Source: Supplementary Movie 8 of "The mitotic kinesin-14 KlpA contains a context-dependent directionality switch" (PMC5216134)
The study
The authors purify KlpA, a mitotic kinesin-14 from the fungus Aspergillus nidulans, from bacteria and use TIRF microscopy to study how it moves on microtubules in several in vitro assays. There are no cells in the movie.

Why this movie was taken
It tests GFP-KlpA-Δtail, a truncated KlpA (residues 303–770) lacking the N-terminal nonmotor tail and carrying GFP, in buffer with 1 mM ATP. Taxol-stabilised microtubules are fixed to the coverslip. Three stacked panels show the same field: top, microtubules (HiLyte 647, shown red), each polarity-marked with a bright plus end and a dimmer remainder towards the minus end; middle, GFP-KlpA-Δtail (green); bottom, overlay. The white arrowhead marks the plus end of the microtubule used for the paper's kymograph. 301 frames, 1 frame per second, printed clock 00:00 to 05:00 (min:sec). Scale bar 5 µm.

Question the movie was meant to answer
How do KlpA molecules without the tail behave on single microtubules; do they move along them, and if so in what manner and direction, and how are they distributed along the microtubules over time?

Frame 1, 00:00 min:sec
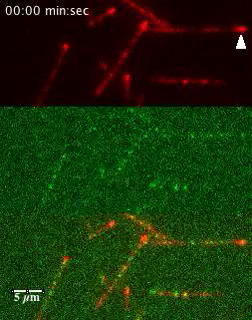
KlpA is a kinesin-14, a dimeric motor that helps organise the mitotic spindle. Its catalytic heads sit at the C-terminus behind a coiled-coil stalk, and in kinesin-14s the N-terminal tail generally supplies a second, ATP-independent grip on microtubules. Other kinesin-14s, such as fly Ncd, step toward the minus end, and a lone dimer usually lets go after very little movement. The tail is missing here, so GFP-KlpA-Δtail (probably still dimeric, since it should keep stalk sequence) must rely on its heads. With 1 mM ATP the heads can cycle, and the immobilised, polarity-marked microtubules allow any travel to be assigned a direction. The test is whether the heads alone can bind, stay on and move, and toward which end.

At the start, motors are already bound but sparse. GFP forms faint, separate puncta along several lattices, including the arrowed microtubule, with a few brighter spots on the lower horizontal one that may be several motors together or small aggregates. The bright plus-end segments, including the arrowed one, carry no obvious GFP enrichment, and no clear minus-end cap stands out. The haze is probably partly unbound motor in solution. One frame cannot separate stepping from diffusion or static binding.

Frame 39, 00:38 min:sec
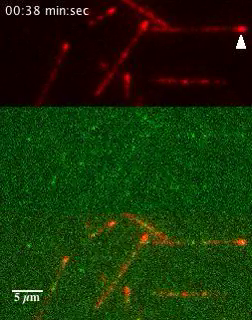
The tailless motors bind in more than one way: some contacts last tens of seconds, others end abruptly, and a few shift along the lattice. On the upper oblique microtubule a GFP-KlpA-Δtail spot stays from 0 to 38 s with only small shifts, and weaker sites recur on the arrowed one, notably about 3.6 µm behind its plus end. On the lower horizontal microtubule a spot roughly doubles in brightness at 7 s, holds until 16 s and falls within one second. A motor or small group releasing or bleaching in one step would look like this, so it was not a permanently stuck aggregate.

Two brief displacements are visible, both toward a minus end. On the left microtubule a bright patch drifts from about 9 to 11 µm behind the plus end between 4 and 22 s, roughly 0.1 µm/s, as far as the field allows; on the central one a spot shifts from about 6.3 to 8 µm at 27-31 s. Both are short enough for diffusion or exchange between neighbours to explain them. Neither the arrowed plus end nor any visible minus end gathers lasting GFP.

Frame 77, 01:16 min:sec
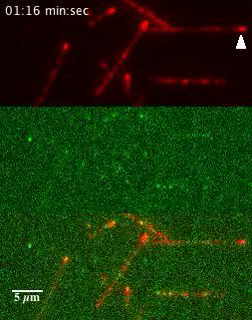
The tailless motors linger at many sites, wandering slightly instead of being carried to one end. On the upper oblique microtubule the GFP-KlpA-Δtail spot remains throughout, shifting by nearly 1 µm until about 50 s and returning by about 66 s, a reversal that slow diffusion explains better than directed stepping. A site about 7.7 µm behind the central microtubule's plus end is filled for most of this period, and weak sites persist on the arrowed lattice. Head-only attachment can therefore outlast one second by far, or some sites are refilled quickly.

Other contacts change more sharply. On the lower horizontal microtubule a spot toward one end brightens at 63 s and persists until about 76 s, while weaker signal fills the opposite half. The left microtubule's plus end is occupied from about 33 s and is brightest at 50-54 s, then dims in one second but keeps weak GFP. That is a stay of tens of seconds with a partial loss, not a growing cap. The arrowed plus end shows no enrichment. Bleaching or release could each cause the sudden dimming, and no clear run toward either end is visible.

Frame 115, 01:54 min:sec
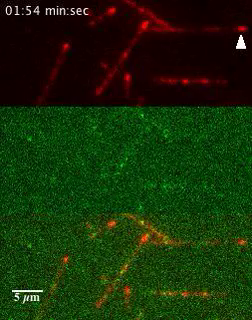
The tailless motors combine long stays with one short drift toward a minus end. Where the arrowed and upper oblique microtubules meet, a GFP-KlpA-Δtail spot appears at about 82 s, shifts about 1 µm toward the arrowed plus end by 90 s, moves back and then lingers. Such reversal fits slow diffusion on the lattice, although the crossing leaves its microtubule uncertain. The upper oblique site stays filled, and a bright spot on the lower horizontal microtubule persists from 91 to 108 s before dropping in one second.

On the central oblique microtubule, signal near the plus end at 96 s lies about 2 µm back at 99 s, 3 µm at 107-110 s and 4.5 µm at 113 s. A slow minus-end movement of about 0.15-0.2 µm/s explains this order, but the spot weakens and backtracks, so biased diffusion or several motors remain possible. A separate mid-lattice site, about 7 µm behind the plus end, does not move. The very bright patch near the lower part of the left microtubule at 95 s lasts one frame, so it was probably a passing aggregate. The arrowed plus end gains no lasting GFP.

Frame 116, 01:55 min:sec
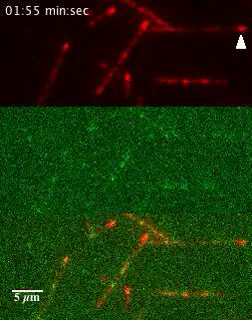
The tailless motors mostly stay where they were over this second, while one weakly occupied site brightens. On the central oblique microtubule the mid-lattice GFP-KlpA-Δtail patch, about 7 µm behind the plus end, is as bright as at 114 s. A compact spot stands out about 2.5 µm nearer the minus end, where faint signal has recurred since about 109 s. A new motor joining or landing there fits better than travel from the neighbouring patch, since other kinesin-14s step well below 1 µm/s, but a short diffusive excursion remains possible.

The left microtubule's site about 5 µm behind its plus end and the spot near the arrowed microtubule's junction also persist. Both have been filled for about half a minute, so these are lasting contacts or rapidly refilled sites, not one-second visits. The lower horizontal microtubule keeps faint patchy signal and the arrowed plus end shows no clear GFP. A one-frame brightening of a weak spot is close to noise and does not measure how fast motors turn over.

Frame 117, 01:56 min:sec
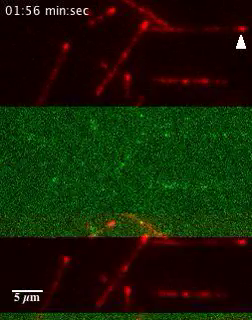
The tailless motors hold their main sites over this second, while the brief brightening on the central oblique microtubule ends. Its compact GFP-KlpA-Δtail spot toward the minus end returns to near background at 116 s, with no clear new spot nearby. A very short landing, a diffusive excursion, bleaching or noise could each account for it. The mid-lattice patch remains in place, slightly weaker.

The left microtubule's site and the spot near the junction of the upper oblique and arrowed microtubules also stay, extending contacts that began about half a minute earlier. Faint specks lie along the arrowed lattice, including the recurrent site about 3.6 µm from its plus end, but the tip shows little. Head-only binding therefore spans a wide range of durations, or some sites refill quickly. One second is too short to exclude slow stepping. The missing GFP in much of the overlay is a display fault, since the GFP panel is intact, so it does not mean motors detached together.

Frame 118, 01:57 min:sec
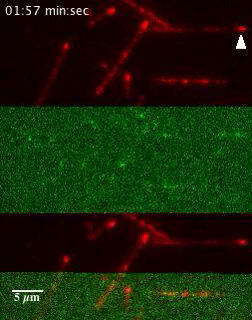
The tailless motors keep their established sites while one new contact appears on the arrowed microtubule. GFP-KlpA-Δtail newly stands out about 1.6 µm behind the plus end, on the inner side of the bright segment. The fainter patch about 2 µm farther back is the site that has recurred since early in the movie. Both are visible together, so a fresh landing explains the newcomer better than travel from that site, and one frame near a tip is not accumulation.

Elsewhere the population hardly changes. The left microtubule's spot dims but remains above background, and its motor could have blinked, bleached in part or been joined by noise. The junction spot, the upper oblique site and the central mid-lattice patch all persist. Some heads, or groups of heads, therefore hold on for many seconds even without a tail, while others make contacts too short to follow. A doubtful speck nearer the left microtubule's plus end lies too far away to have been reached by stepping in one second.

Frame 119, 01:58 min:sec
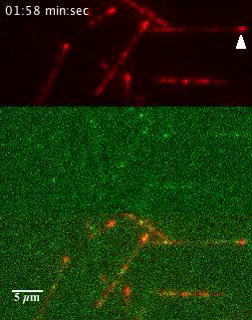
The tailless motors are in a steady second, with most bound spots staying put. The GFP-KlpA-Δtail contact that appeared behind the arrowed plus end at 117 s remains at nearly the same place, so it was not single-frame noise. The weaker site about 2 µm farther back dims. Two seconds near the tip shows neither accumulation nor delivery.

On the left microtubule the dimmed spot recovers at the same site, which makes blinking, noise or a partial loss more likely than complete release and rebinding. A weak spot also appears at the central microtubule's plus end while its mid-lattice patch, about 6 µm away, dims in place; that gap is too large for stepping in one second. The junction spot strengthens slightly and the upper oblique site persists. This mixture of stationary contacts and new landings shows no directed flow over one second, although a motor stepping at a few tenths of a micrometre per second would barely shift in that time.

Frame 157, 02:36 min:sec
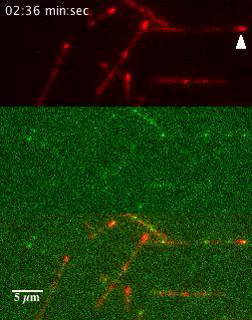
A tailless motor, or small group, makes the clearest directed movement so far on the arrowed microtubule. A GFP-KlpA-Δtail spot about 11 µm behind the plus end at 121-122 s reaches 12 µm at 124 s and joins the spot already lingering near the junction at about 13 µm by 126 s. The combined spot is roughly 1.5 times brighter than before and lies about 14 µm back at 130-134 s. That is about 0.3 µm/s toward the minus end, so ATP-driven stepping is likely. Afterward the spot shifts back and forth by up to 1 µm until 156 s, which looks more like slow diffusion. Two groups meeting may help both stay attached.

Other contacts do not join this run. The site 3.6 µm from the arrowed plus end drifts slowly to about 3 µm by 150 s, while another spot nearer that tip moves or redistributes briefly plusward at about 122-124 s. On the central microtubule a streak about 3 µm long fills at 150 s and fades within seconds, as brief diffusion or several landings would. The lower horizontal pattern also changes, and no lasting end cap forms.

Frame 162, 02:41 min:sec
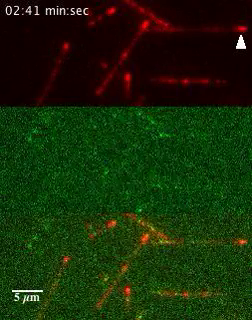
The tailless motors near the junction separate into two neighbouring positions while most other sites hold. The GFP-KlpA-Δtail spot on the minus-end part of the arrowed microtubule, where two groups met about half a minute earlier, lies about 13.7 µm behind the plus end to 158 s. At 159-161 s a second spot appears near 13 µm while the first remains near 13.9 µm. The meeting groups may have parted, or another motor landed alongside. Short diffusion could do either, and the original site stays filled, so this is not a run toward the plus end. The crossing also leaves the lattice of each spot uncertain.

The arrowed plus-end spot dims by 157 s but weak signal remains there at 159-160 s, a lingering or refilled contact without accumulation. The recurrent site about 3 µm back, held until 156 s, is lost at 157 s, consistent with release or bleaching of few molecules. A mid-lattice spot flickers at 158-159 s. Several lattice signals are weaker at 158 s, but a bright spot stuck off the microtubules is not, so a common imaging dip is uncertain. No sustained transport is visible in this interval.

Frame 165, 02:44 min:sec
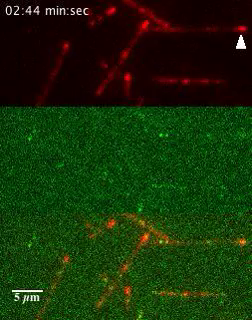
The tailless motors near the junction remain bound and alternate between one merged spot and two close positions. The GFP-KlpA-Δtail signal on the minus-end part of the arrowed microtubule is a single bright spot at 162 s, then separates into two about 0.8 µm apart at 163 and 164 s. It is not lost at 162 s, so slow diffusion of two motors or groups past each other explains the change at least as well as release and landing. Where two microtubules meet, they could also occupy different lattices.

Elsewhere, contacts vary. The upper oblique signal thins by 164 s but its main site remains, while a spot about 2.5-3 µm behind the left microtubule's plus end appears without a clear precursor, as a fresh landing would. The lower horizontal microtubule's strongest signal changes from one end at 163 s to the opposite half at 164 s, too far for stepping, so separate motors are involved. Weak GFP persists at the arrowed plus end. Long contacts with small reversals dominate this short interval, with no clear run.

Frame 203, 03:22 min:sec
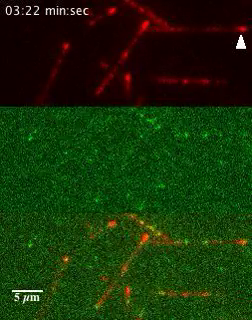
A tailless motor group now makes a sustained run toward the minus end of the arrowed microtubule. A compact GFP-KlpA-Δtail spot starts about 1.6 µm behind the plus end at 184 s and lies at 3.1 µm at 190 s, 5.0 µm at 196 s and 6.8 µm at 202 s. It advances about 0.3 µm/s through nearly every one-second frame without reversing, too orderly for chance landings. The speed matches microtubule gliding by tailless KlpA, about 0.29 µm/s (PMC11055046), as expected if the heads are stepping with ATP. The number of motors is unknown. A small cluster could stay on where one dimer would not, since as few as two nonprocessive kinesin-14s can move processively when coupled (PMC5852081).

Other motors do not travel with it. Signal remains at the plus end behind it, and a second spot about 9.5-10 µm back appears at 190 s and shifts little. The spot near the junction, in place since about 82 s, brightens to 187 s, dims and disappears at 189 s, an abrupt release or bleaching after a very long stay. Stationary and wandering contacts are still more common than runs.

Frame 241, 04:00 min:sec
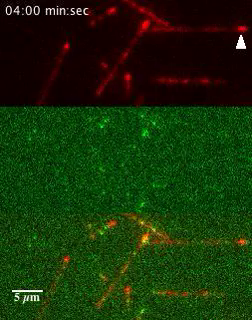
The tailless motor group completes its run along the arrowed microtubule and appears to reach its minus end. The GFP-KlpA-Δtail spot goes from about 7 µm behind the plus end at 202-203 s to 10.3 µm at 211-213 s, 13 µm at 220-221 s and 16 µm at 231-232 s, keeping about 0.3 µm/s over some 15 µm since 184 s. At 10-10.5 µm it meets a stationary spot, passes on, and leaves signal there until about 237 s. Running and lingering motors can therefore share a lattice.

The arrowed minus end lies beside the central microtubule's plus end. As the runner arrives at 232-234 s, a bright cluster builds at that plus end and is held through 240 s. The same motors probably paused there or transferred to the second lattice, though fresh landings could contribute. Its position at a plus end thus may reflect arrival by minus-end-directed movement on the neighbour.

Other contacts stay put: the short upper-left microtubule keeps a spot about 2 µm behind its plus end, and the lower horizontal one holds a steady spot near one end from 223 s.

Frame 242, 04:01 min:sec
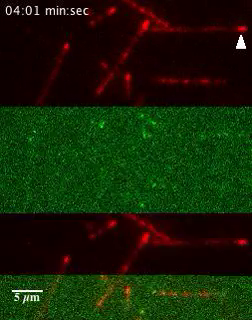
The tailless motors hold their sites over this second, including the group at the meeting of the arrowed minus end and the central plus end. Its GFP-KlpA-Δtail spot is dimmer and more spread out at 241 s than at 240 s but stays within about 1 µm and well above background. Partial release, short diffusion, blinking or bleaching could cause this. A one-second dip does not show departure, and at about 0.3 µm/s the group's earlier travel would have produced only a small shift.

On the short upper-left microtubule the spot about 2 µm behind the plus end stays put, and the two main upper oblique sites remain filled. The lower horizontal microtubule's signal contracts around the same steady site near one end. On the arrowed lattice, faint GFP lies about 3.5 µm and 7 µm behind the tip, where weak sites were already present. Long-lasting or refilled contacts therefore dominate this interval. The overlay's missing GFP is a display fault, not detachment.

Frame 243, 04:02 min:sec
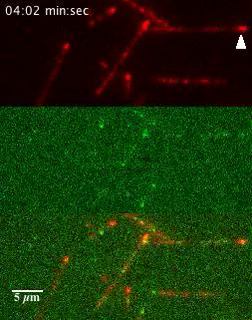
The tailless motors regroup where the arrowed minus end meets the central plus end. The GFP-KlpA-Δtail spot is compact and brighter again at 242 s, within about 0.5 µm of its earlier site. The dip a second before was therefore probably flicker, short diffusion or quick rebinding within a group that remains bound. The close spacing of the two microtubule ends still prevents assigning the group to one lattice, and its steady position fits a pause after the run that arrived here about ten seconds earlier.

On the arrowed microtubule, faint signal forms a broken row roughly 2.5-7 µm behind the plus end, including its recurrent sites near 3.5 and 7 µm. Several points light up together and none advances, so separate contacts or rapid diffusion explain this better than a run, though it is close to noise. A weak spot appears mid-lattice on the central microtubule, at a site often filled earlier, while the upper oblique sites dim in place. The short upper-left and lower horizontal sites hold, consistent with lingering or refilled contacts.

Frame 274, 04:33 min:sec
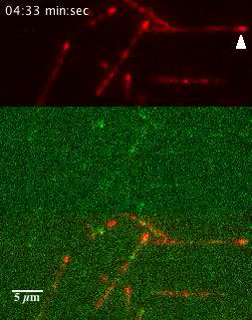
The tailless motor group leaves its pause and heads down the central oblique microtubule toward the minus end, while another moves the same way on the arrowed one. The GFP-KlpA-Δtail cluster holds at the central plus end until 263 s, with signal reaching about 2-2.6 µm along the lattice at 259-263 s. The main spot is at 2.1 µm at 266 s, 2.9 µm at 268 s and 4.0 µm at 273 s, and the tip is largely emptied. This is about 0.3 µm/s, matching the earlier arrival along the arrowed lattice. Its place and brightness suggest that the same group changed microtubules after about 30 s, although exchange during the pause cannot be excluded.

On the arrowed microtubule a dimmer spot advances from about 6.3 µm behind the plus end at 256 s to 8.7-9 µm by 272-273 s, roughly 0.15 µm/s and also without clear reversal. Fewer motors or more pausing could make it slower. The lower horizontal microtubule keeps a spot near one end until about 269 s, then it dims in place. Directed travel thus coexists with stationary contacts, and no plusward run is visible.

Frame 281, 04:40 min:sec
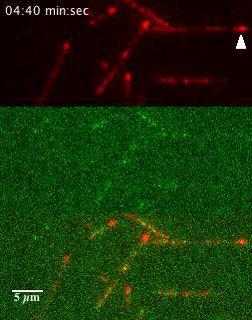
Two tailless motor spots continue toward minus ends on different microtubules. On the central oblique one, the leading GFP-KlpA-Δtail spot lies about 4 µm from the plus end at 273 s, 4.5 µm at 274 s, 5 µm at 276 s, 5.6 µm at 278-279 s and 6.3 µm at 280 s, about 0.3 µm/s. It is dimmest at 276-277 s but a weak spot remains on its path. ATP-driven stepping is the best reading. A few motors exchanging within a group could advance this way even if each dimer lets go quickly, so this need not mean single-motor processivity.

On the arrowed microtubule the dimmer spot goes from about 9 to 10.2 µm behind the plus end, keeping its slower pace of about 0.15 µm/s. The arrowed tip itself shows no buildup. Other contacts stay brief: a streak about 3 µm long appears on the minus-end part of the central lattice at 280 s, too far ahead to have come from the runner, and may reflect fast diffusion or several landings. A compact spot on the lower horizontal microtubule lasts only around 279 s.

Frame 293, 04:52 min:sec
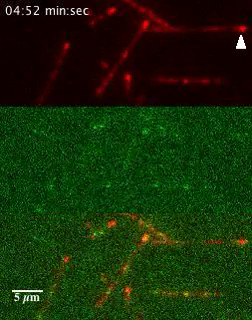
The tailless motors continue both minus-end-directed runs. On the central oblique microtubule the leading GFP-KlpA-Δtail spot lies about 6.3 µm from the plus end at 280 s, 7.3 µm at 282 s, 8.2 µm at 284 s, 9 µm at 286 s, 10.3 µm at 290 s and 11 µm at 292 s, nearly 0.4 µm/s without reversing. It is faint at 288 s but reappears where the same pace predicts. On the arrowed microtubule the slower, dimmer spot moves from about 10.2 to 11.5 µm, less smoothly because it passes a site where others often linger. Chance landings would rarely keep either order, so ATP-driven stepping of the heads is the best reading. Small clusters or exchanging groups could explain how they stay on.

Other motors do not follow: a spot 3.5-4 µm behind the central plus end makes no minus-end advance at 286-288 s, and GFP has returned to that plus end from about 281 s, probably as new arrivals. The arrowed lattice also fills as a faint row at 286 s and loses most of it by 288 s, too fast for transport and consistent with brief contacts or rapid diffusion. No minus-end cap has formed.

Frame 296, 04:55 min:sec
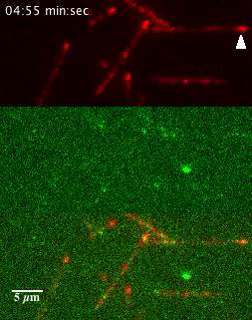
The tailless motors carry the minus-end-directed run onward on the central oblique microtubule. The leading GFP-KlpA-Δtail spot lies about 11 µm behind the plus end at 292 s, 11.3 µm at 293 s, 11.6 µm at 294 s and 11.9 µm at 295 s, about 0.3 µm/s, leaving roughly 2 µm to the minus end. Consecutive one-second positions in order strengthen the case for ATP-driven stepping by the heads, probably in a small cluster or exchanging group.

The slower spot on the arrowed microtubule also edges from about 11.5 to 11.9 µm behind its plus end, and a stationary spot near the junction now lies about 1.3 µm ahead of it. Other motors do not share this motion. A spot at one end of the lower horizontal microtubule stays in place, while its mid-lattice neighbour is lost by 293 s. Signal persists at the central plus end, where the adjoining arrowed microtubule's minus end could contribute. The upper oblique row fills and thins again. The very bright spot appearing at 295 s lies far from the nearest visible lattice, so it is probably an aggregate passing near the glass, not microtubule binding.

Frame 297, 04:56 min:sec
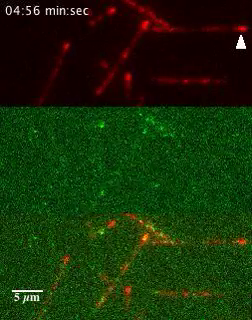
The tailless motors advance the central oblique microtubule's minus-end-directed run by one more short step. The leading GFP-KlpA-Δtail spot moves from about 11.9 to 12.4 µm behind the plus end, leaving less than 2 µm to the minus end. One second's shift is barely above the localisation error, but it keeps the established direction and fits 0.3-0.4 µm/s, so continued stepping by a small cluster or exchanging group remains the best reading. On the arrowed microtubule the slower spot shifts by about 0.2 µm, too little to judge in one second, though in line with its earlier direction.

Other motors behave locally. The upper oblique microtubule regains a row of several spots at once, which suggests new landings or rebinding, not one group travelling. The site 2 µm behind the short upper-left microtubule's plus end brightens in place, while the lower horizontal spot weakens without moving. The arrowed tip shows no retained GFP. The very bright spot off the lattices is gone after one frame, as expected for an aggregate passing briefly near the glass.

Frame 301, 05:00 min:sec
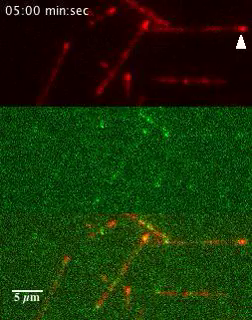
The tailless motors complete the minus-end-directed run on the central oblique microtubule. The leading GFP-KlpA-Δtail spot advances each second, from about 12.4 µm behind the plus end at 296 s to 13.9 µm at 300 s, where the lattice ends. The average, about 0.35 µm/s since 266 s with no reversal, matches the earlier run along the arrowed microtubule, so ATP-driven stepping by the heads is well supported. A small cluster probably explains the persistence. The movie stops as it arrives, so retention at the minus end is untested.

The slower arrowed spot reaches about 13 µm by 298-300 s and merges with signal near the junction, which brightens. Since 256 s it has moved nearly 7 µm at about 0.15 µm/s. All the long runs seen have gone toward minus ends. They remain outnumbered by contacts that sit, wander slightly or flash: the short upper-left and lower horizontal sites largely hold, the central plus-end signal dims at 299 s and returns, and a faint spot appears about 9 µm behind that plus end, too far back to belong to the leading group. Without the tail, no lasting cap grows at the arrowed plus end.

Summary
KlpA is a kinesin-14. Its C-terminal heads bind microtubules and hydrolyse ATP, and its missing tail would normally be expected to add a second grip. With heads only, GFP-KlpA-Δtail stayed sparse and behaved in three ways. Many spots lingered at or near one site for tens of seconds, some shifting back and forth by up to 1 µm, as on the upper oblique microtubule and near the junction (82-188 s). Other signals filled about 3 µm of lattice and faded within a second or a few (150, 280, 286 s), as brief landings or fast diffusion would.

A few spots ran steadily, all toward minus ends. One crossed the arrowed microtubule at 184-232 s, about 15 µm at 0.3 µm/s. A cluster then sat where that minus end meets the central plus end, and at 266-300 s a spot ran about 12 µm down the central microtubule at 0.35 µm/s, probably the same group after a transfer. A dimmer spot moved nearly 7 µm on the arrowed lattice at 256-300 s, about 0.15 µm/s. A shorter run came at 121-130 s.

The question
Tailless KlpA binds single microtubules, mostly by lingering, wandering slightly or touching briefly, and occasionally moves far. Clear runs go only toward the minus end; no comparable plusward run is visible. The distribution stays scattered. The arrowed plus end is weakly occupied at times (157-210 s) but grows no cap, whereas full-length KlpA in the companion movies runs plusward and builds a bright plus-end cap within five minutes. The tail therefore seems needed for plus-end travel and accumulation. Other work describes tailless KlpA as mostly diffusive on single microtubules with no apparent directional preference (PMC11055046). The commoner non-running spots fit that; the few runs here may be small clusters. One-second sampling cannot separate diffusion from exchange in the weakest signals, and few runs cannot establish a population bias.

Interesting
First, the long runs move about as fast as microtubules glide on tailless KlpA, 0.29 µm/s (PMC11055046). The heads may be intrinsically minus-end-directed, with persistence from coupling, since as few as two nonprocessive kinesin-14s can move processively together (PMC5852081). I am confident of direction and continuity, not of motor number. Bleaching-step counts, dilution and an ADP control would test it.

Second, a group seems to pause about 30 s at a crossing of ends (234-264 s), then continue on another microtubule. Transfer is likely but could be replacement by new motors. Two-colour motor mixtures would distinguish these.

Third, a moving spot joined a lingering one near the junction (126 s), and the brighter pair moved on, then wandered, and later seemed to split (159-164 s). Encounters may lengthen attachment. My confidence is low, because two lattices meet there. Isolated microtubules and faster imaging would test it.

